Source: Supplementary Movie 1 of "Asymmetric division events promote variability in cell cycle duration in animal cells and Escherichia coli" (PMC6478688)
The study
The authors film single Madin-Darby canine kidney (MDCK) cells for days in culture, track every nucleus to build lineage trees, and compare cell cycle durations between related cells. They ask what contributes to differences in these durations. Cells receive either non-targeting siRNA or siRNA against ninein, a centrosomal protein.

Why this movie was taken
It is an example of the non-targeting siRNA condition, and its tracks gave lineage tree ID8. The recording starts from one isolated, sparsely seeded cell expressing YFP-tagged histone 2B, which marks chromatin. Widefield imaging, 20x objective, 37 °C. Left panel: the fluorescence channel in grey. Right panel: the same channel in red with Imaris tracking marks on top: white squares mark tracked nuclei, and lines are their tracks, coloured by time (blue to red, colour bar labelled Time). The whole set of tracks is already drawn in the first frame. One distinct image is 15 min; the file repeats images. Scale bar 20 µm.

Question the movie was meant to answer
When does each cell in the lineage divide, and how do cell cycle durations compare between related cells?

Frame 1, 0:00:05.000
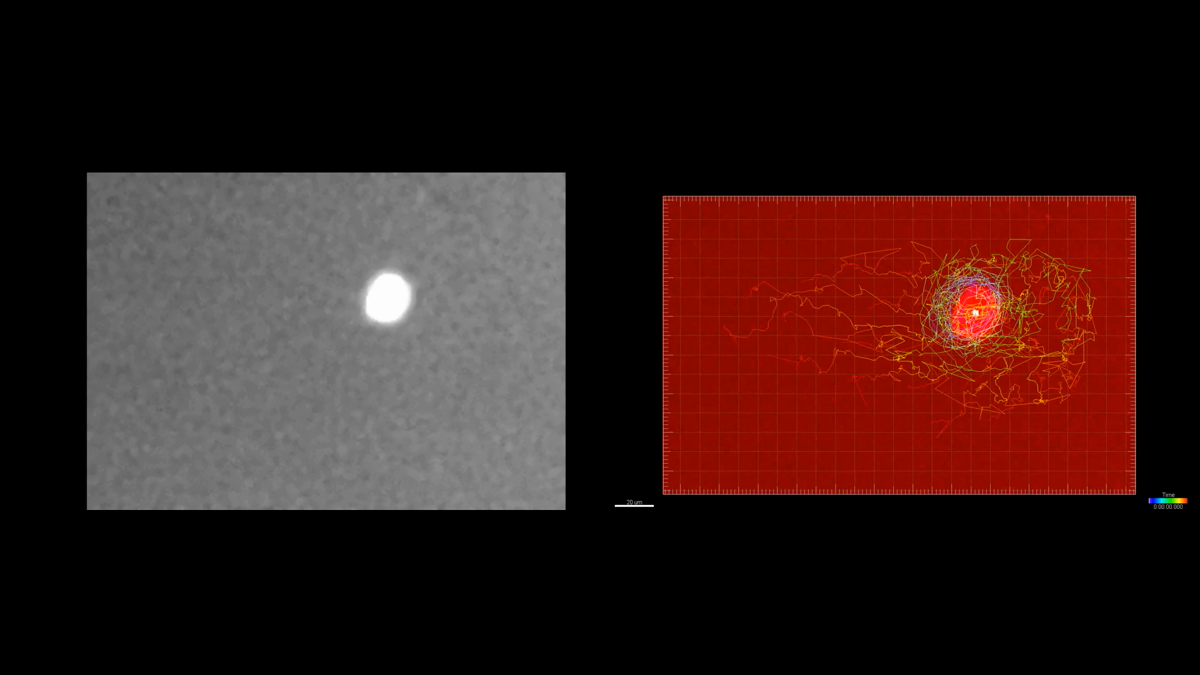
A single MDCK cell, an epithelial cell from dog kidney tubule, is about to found a clone. Only its chromatin is visible, through YFP-histone 2B built into nucleosomes; the cytoplasm, membrane and centrosomes are unlabelled. In a cycling cell this chromatin is replicated in S phase, condenses into a plate at metaphase and separates into two daughter nuclei, so each division can be timed to within about one 15 min image. Sister cells share a mother's cytoplasm and inherit proteins, mRNAs and centrosomes of different age from her. Comparing sisters, cousins and generations can therefore show how far cycle length is inherited, differs between sisters or varies by chance. Non-targeting siRNA should leave ninein, which anchors microtubules at mature centrioles, intact, making this the reference lineage.

The founder is most likely in interphase: its chromatin fills one smooth, compact oval, with no plate or paired masses, and no other nucleus lies nearby. The signal is saturated, which hides chromatin texture and exaggerates nuclear size, so G1, S and G2 cannot be told apart. Its birth was not filmed, so its full cycle length cannot be measured. The tracks already drawn record later movements of its descendants, not its present state.

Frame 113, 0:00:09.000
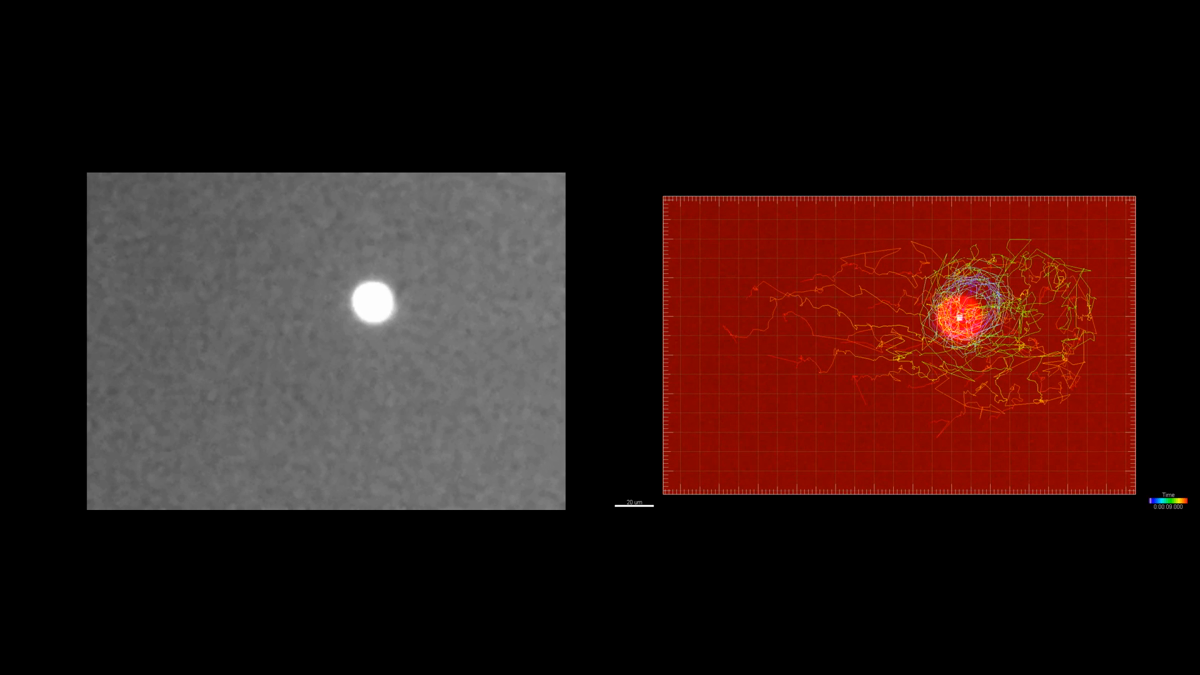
The founder has not divided. One undivided chromatin mass persists with no metaphase plate or second nucleus, so generation one has not begun. The nucleus is being moved and reshaped: its long axis tilts, then its outline rounds up while it shifts about 8 µm, mostly in the later part of the interval. In other adherent cells, actomyosin, microtubule motors and links through the nuclear envelope move and turn the nucleus as the cell crawls. Migration of this isolated cell probably contributes here, although its unlabelled body cannot be followed and stage drift cannot be excluded.

The chromatin outline also becomes nearly circular and roughly a fifth smaller in area. This could mean that the cell is spreading less and flattening its nucleus less, or that it is rounding and starting to condense chromatin before mitosis. Saturation hides the texture that would separate these, and a slight focus change could also contribute, so mitotic entry is only a possibility until a plate or separating chromatin appears.

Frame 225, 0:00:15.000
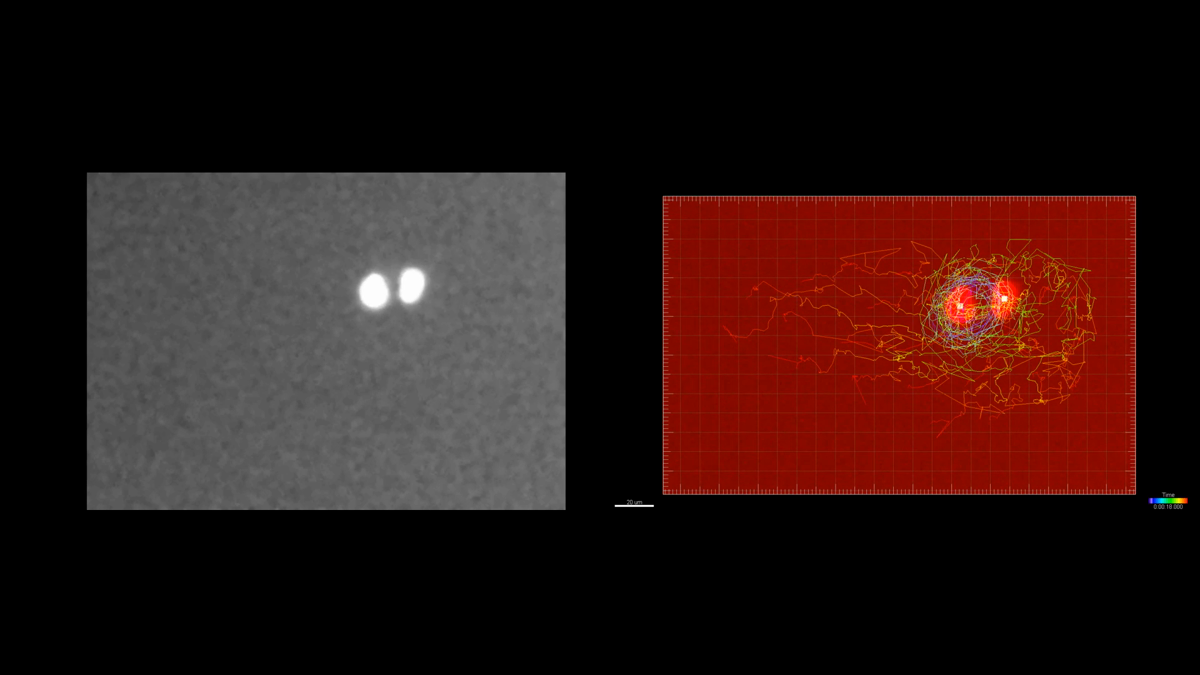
The founder has completed its first mitosis, so two sister cells now start their cycles from the same timepoint. Its single broad chromatin mass elongates slightly, then by clock 0:15 is replaced by two compact, similar-sized masses about 24 µm apart. The spindle has evidently segregated the chromosomes; metaphase and cytokinesis are not resolved. The founder still had a broad nucleus well after the earlier rounding, so that rounding was probably not mitotic entry.

The sisters then stay close but orbit each other: the line joining their nuclei turns clockwise by roughly 65° while their spacing stays at about 22–27 µm. In other work, MDCK groups confined on circular patterns rotate together, and less so when cell–cell adhesion is lowered (PMC9943890). Each sister probably crawls around the other here too, although the contact and cell bodies are unlabelled. Both nuclei enlarge slightly as they reshape, consistent with chromatin decondensing in early G1, though saturation makes the size change uncertain. Neither sister has divided again, so no full cycle duration can be measured yet.

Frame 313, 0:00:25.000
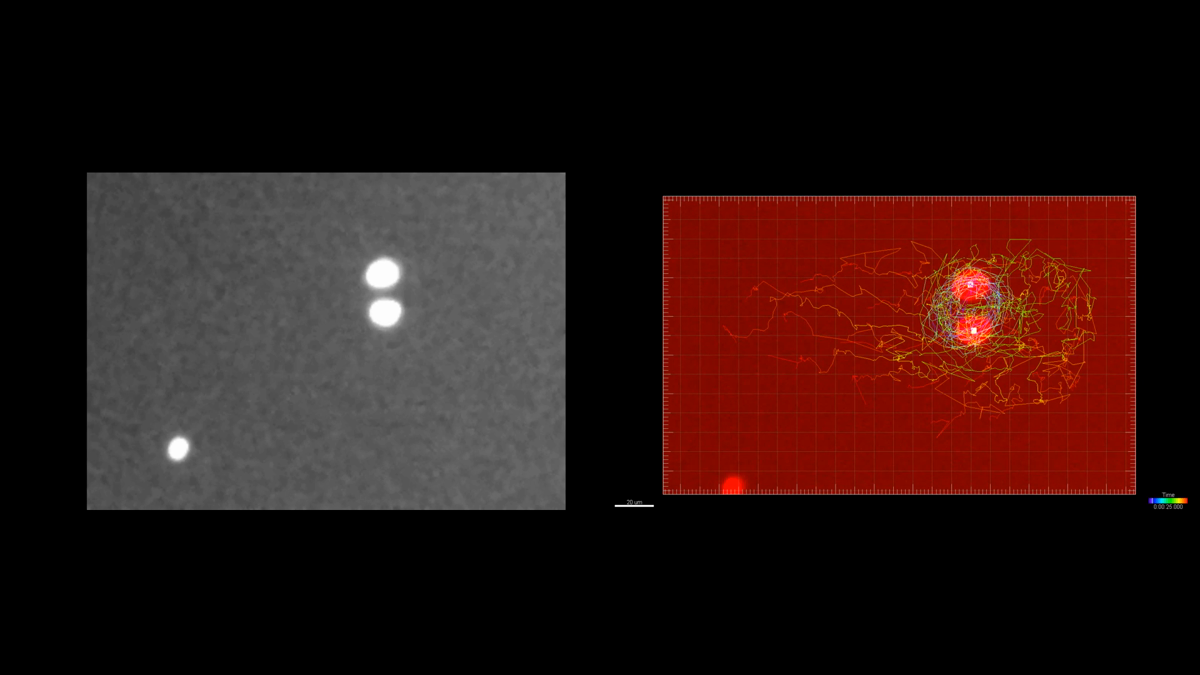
The two sisters remain in their first cycle while their pair rotation slows and stalls. The line joining their nuclei turns clockwise by about another 90°, mostly early, then barely changes. The nuclei first draw together until their signals merge, then separate to about 23 µm. Probably crawling forces at their shared contact first drive the turn, then become balanced as each cell spreads or polarises away from its partner; the unlabelled bodies cannot confirm this. The merging is not refusion, since both nuclei keep separate outlines.

Neither sister has divided: both keep broad, rounded interphase nuclei. A small, compact chromatin body appears beside one sister late on, but it is untracked and neither sister loses chromatin. A similar body later lies more than 100 µm away. If it is the same one, that is too far for an MDCK cell to crawl in the image or two between sightings, so it is probably a loose or dying cell drifting through, not a new lineage member.

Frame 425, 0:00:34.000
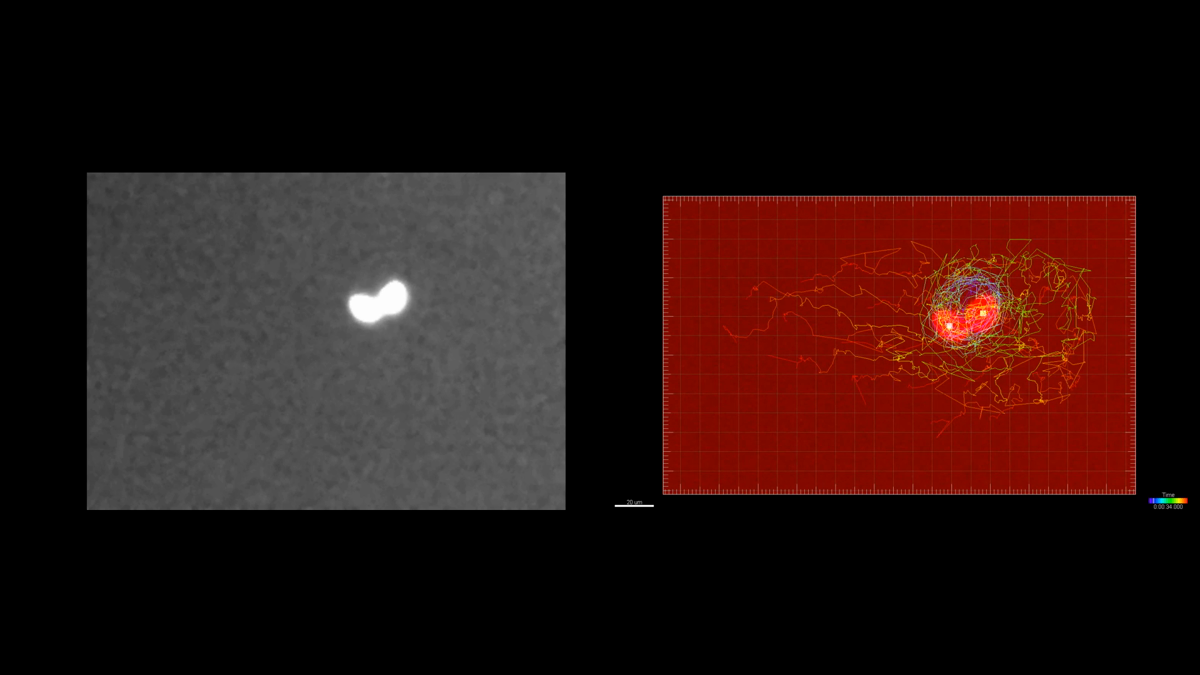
The sisters' pair resumes rotating, but in the opposite sense, so the earlier stall looks like a pause before a reversal. The line joining their nuclei barely moves at first, then turns counterclockwise by about 190° within five images. The nuclei then overlap; if the turn simply continues, as its pace of roughly 30–45° per image suggests, it reaches about 290° by the end. Spacing varies between about 17 and 25 µm. In neural crest cells, cadherin contact suppresses Rac1 and protrusion at the contact and favours them at the free edge (PMC2913244). Probably both sisters repolarised here in a similar way while contacts kept them coupled, though neither Rac nor cadherin is labelled.

Both remain in interphase: two comparably broad nuclei persist, changing only in elongation and tilt, and their merging signals at the end reflect close apposition or overlap. If each clock second is one image, their cycles already exceed about 4.5 h, far short of a typical MDCK cycle.

The compact stray body is gone, fitting a loose cell or debris. A tracking mark briefly appears far away without chromatin, so it shows no new cell.

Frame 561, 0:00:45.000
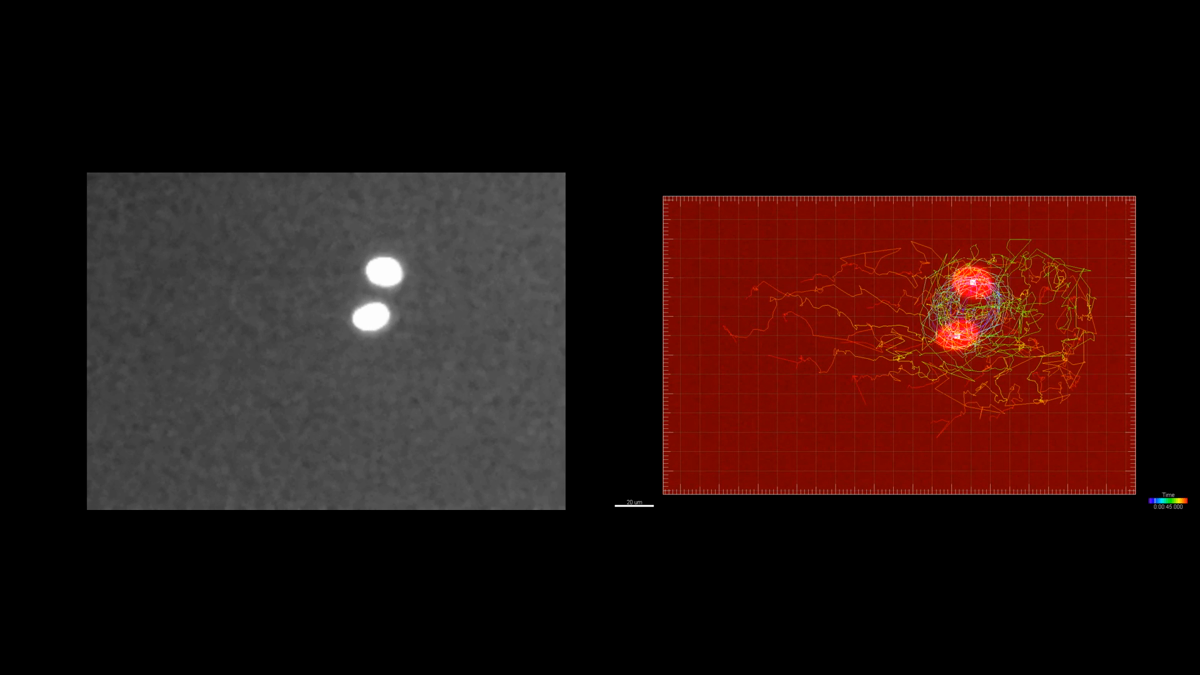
The sisters are still in their first cycle and still turning as a pair, but the rotation reverses again. The line joining their nuclei keeps turning counterclockwise by roughly 110°, quickly at first, with a lull partway through, then swings back clockwise by about 55–60° at the end. Direction is therefore not a fixed property of this pair. Crawling polarity probably keeps being renegotiated, with each sister's protrusions steering it around the other and neither dominating for long. Stable front polarity would instead give persistent rotation.

The nuclei separate from merged signals to a clear gap, roughly half again as far apart. The cells have probably spread or shifted their nuclei away from the shared contact; loss of that contact cannot be ruled out without a membrane label. One nucleus narrows transiently, then broadens again, which suggests reversible mechanical deformation rather than a chromatin plate.

Both remain in interphase with similarly sized nuclei. If one clock second is one image, their cycles now exceed about 7.5 h, and no difference between sisters can be read yet.

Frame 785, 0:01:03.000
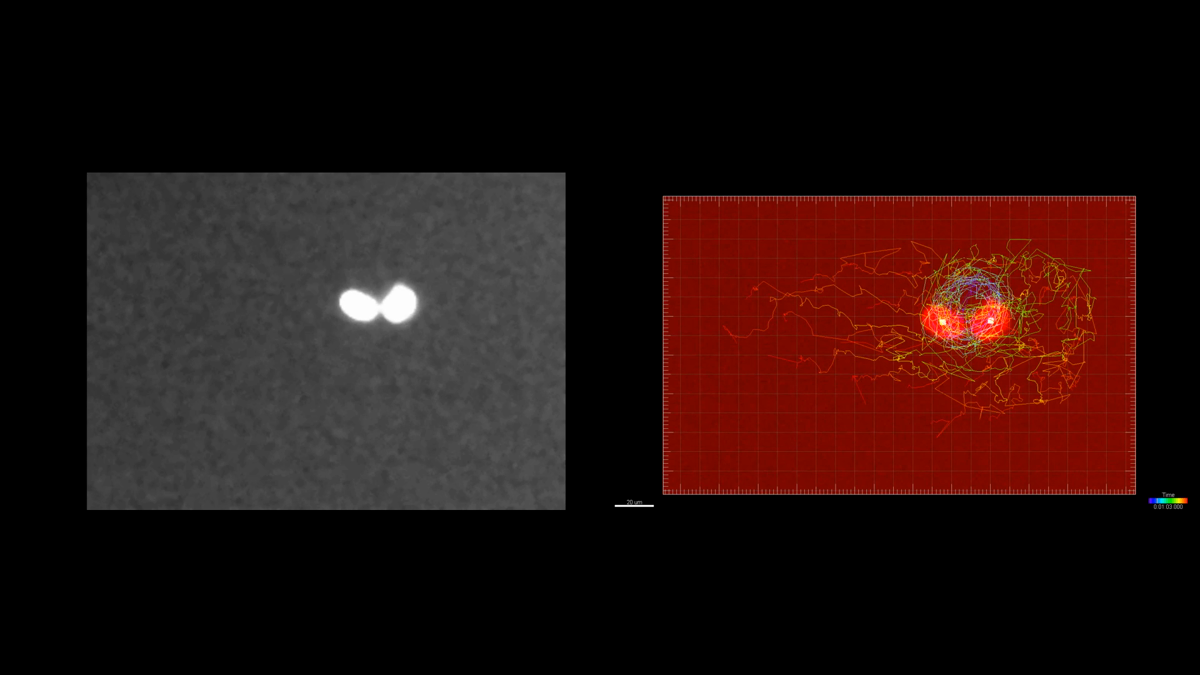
The sisters remain in interphase and still move as a coupled pair. The line joining their nuclei first continues clockwise by about 50°, then turns back and completes nearly a full counterclockwise turn of about 340°, quickest toward the end. Followed image by image, it rarely moves by more than about 45° per 15 min, so each nucleus keeps its identity and a final clockwise swing is unlikely. The earlier clockwise swing was again temporary, fitting crawling polarity that is repeatedly reset.

The nuclei separate to about 30 µm, close to near contact, part again and finish with their signals touching. They probably remain joined by a contact that lets each cell body stretch and recoil, since neither sister wanders off. Bean-shaped and tapered outlines come and go, suggesting mechanical deformation.

Neither nucleus forms a plate or divides. If one clock second is one image, both cycles now exceed about 12 h. The size difference might reflect unequal nuclear growth or flattening, but saturation prevents reading it as a cell cycle difference.

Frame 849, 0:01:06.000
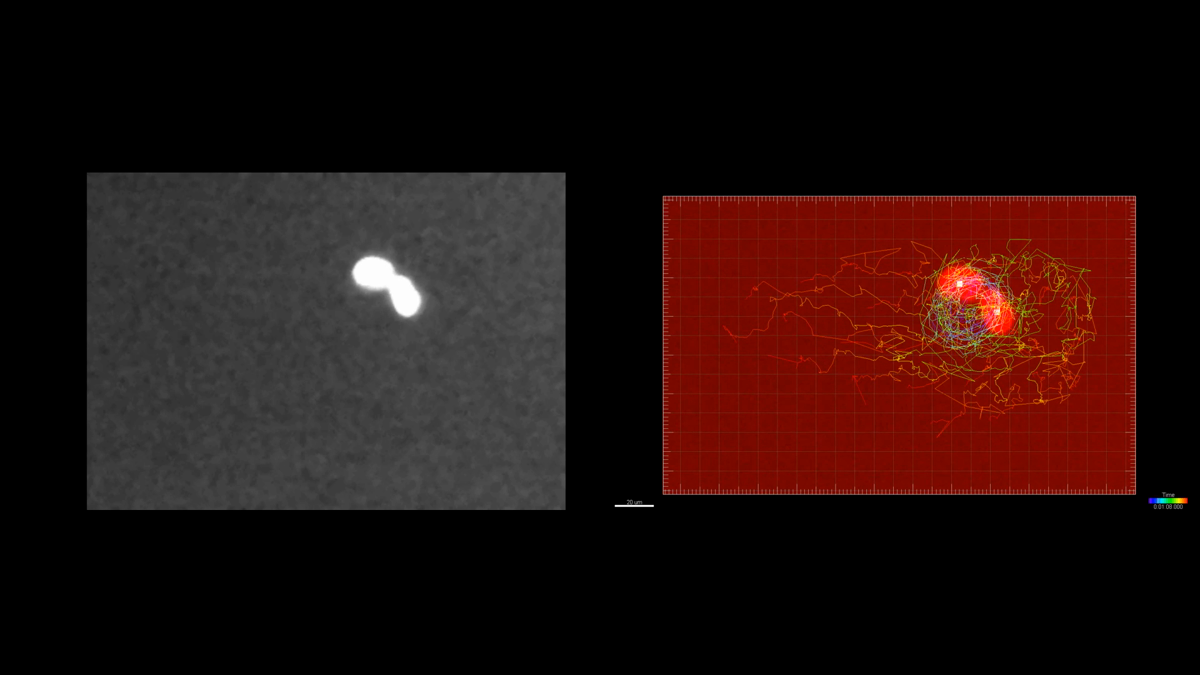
The sisters stay in interphase and keep orbiting counterclockwise. The line joining their nuclei turns by about 140° in one direction, fastest before midway and slower toward the end, and the larger nucleus can be followed throughout. The pair's direction now persists longer than before. Probably each sister's crawling front stays aimed past its partner while their unlabelled contact keeps them coupled: their nuclei remain about 23–31 µm apart even as the pair's midpoint shifts by roughly 14 µm.

As rotation slows, the smaller nucleus becomes narrower and longer and its tapered end meets the other's signal. Traction or squeezing near the contact could stretch it this way; it is still too broad for a convincing metaphase plate, and no chromatin separates. The size difference persists, but differing nuclear tilt or flattening could explain it. Neither sister has divided, so neither cycle length can yet be measured.

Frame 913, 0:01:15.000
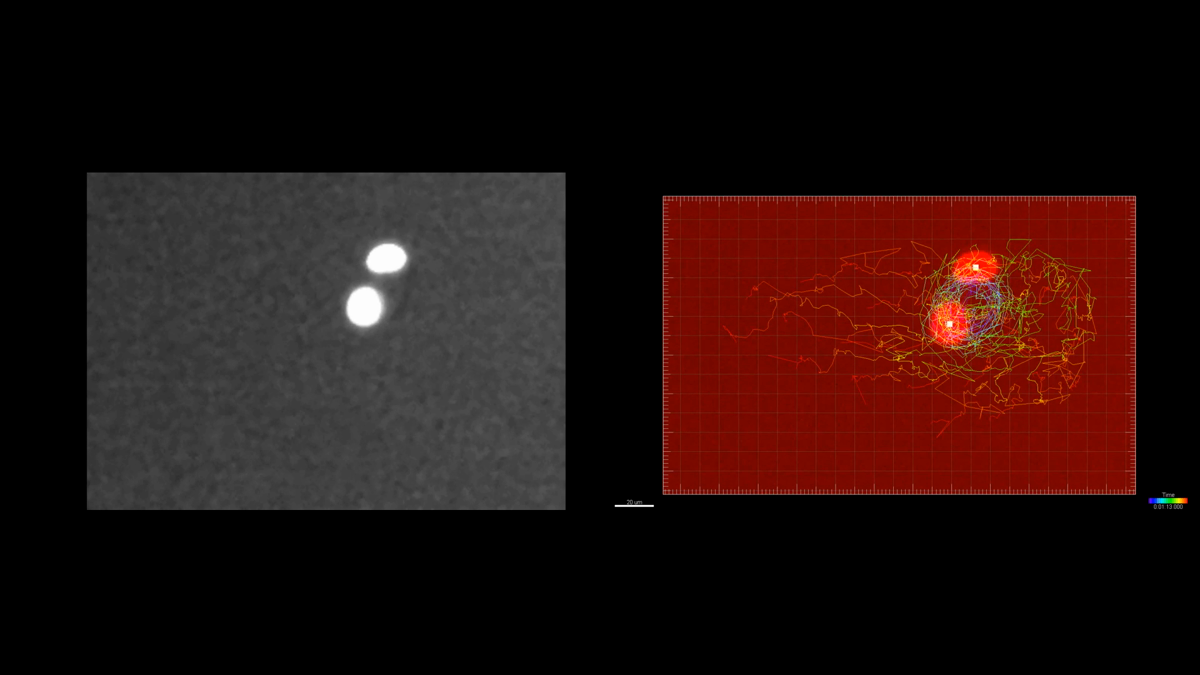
The sisters remain in interphase and keep orbiting counterclockwise, turning by about another 100° without reversal. The present run began near clock 0:47 and has now carried the pair through about 580°, more than one and a half turns in 6.5 h, so crawling polarity has probably become better coordinated across the pair. Near the end the nuclei pull apart from touching signals to a clear gap, their spacing rising from about 23 to 32 µm. A shared contact probably still couples them while the bodies stretch, although an unlabelled contact could also be weakening.

The smaller nucleus becomes two-lobed, keeps a short projection toward its sister, then returns to a smooth, broad oval as the gap opens. No chromatin separates, so this is not anaphase; reversible squeezing or traction near the contact fits better and supports a mechanical origin for the earlier narrowing. The larger nucleus becomes rounder but forms no plate. If one clock second is one image, both cycles have reached about 14.5 h, with no difference between sisters yet measurable.

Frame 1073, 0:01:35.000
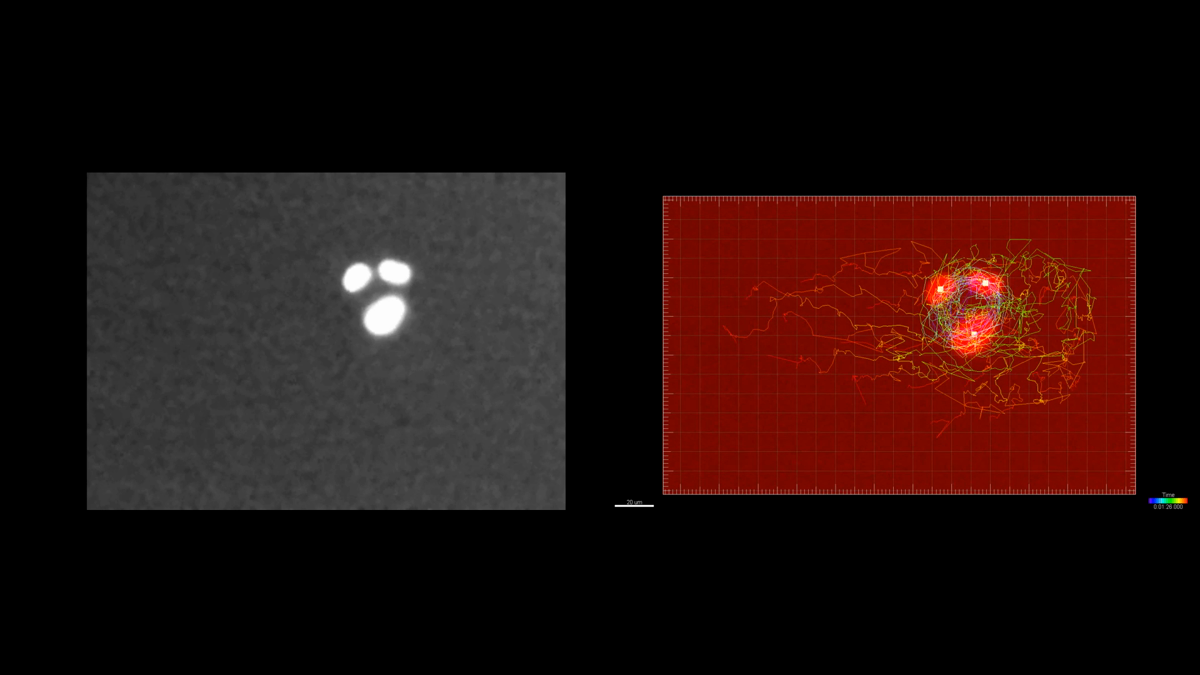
The sister with the larger, rounder nucleus has divided first, so the sisters' cycles now differ. Her chromatin shrinks to a narrow body at clock 1:15, then two small masses appear about 24 µm apart at 1:16, on an axis roughly perpendicular to it; the narrow body was therefore probably condensed, plate-like chromatin. Her rounding in the last note may have been an early sign of mitotic entry.

The other sister keeps one broad nucleus, which bends and smooths again without dividing. The on-screen clock now reads 1:26. If one clock second is one image, the first sister's cycle lasted about 15.25 h and the other's exceeds it by at least 2.5 h. Different inherited components or chance could explain this gap; one pair cannot separate them.

The three cells stay clustered and keep turning counterclockwise by roughly 135–150° after division, slowing midway and then recovering. Their coupling, probably through unlabelled E-cadherin contacts, evidently survives mitosis, and the daughters join the shared rotation.

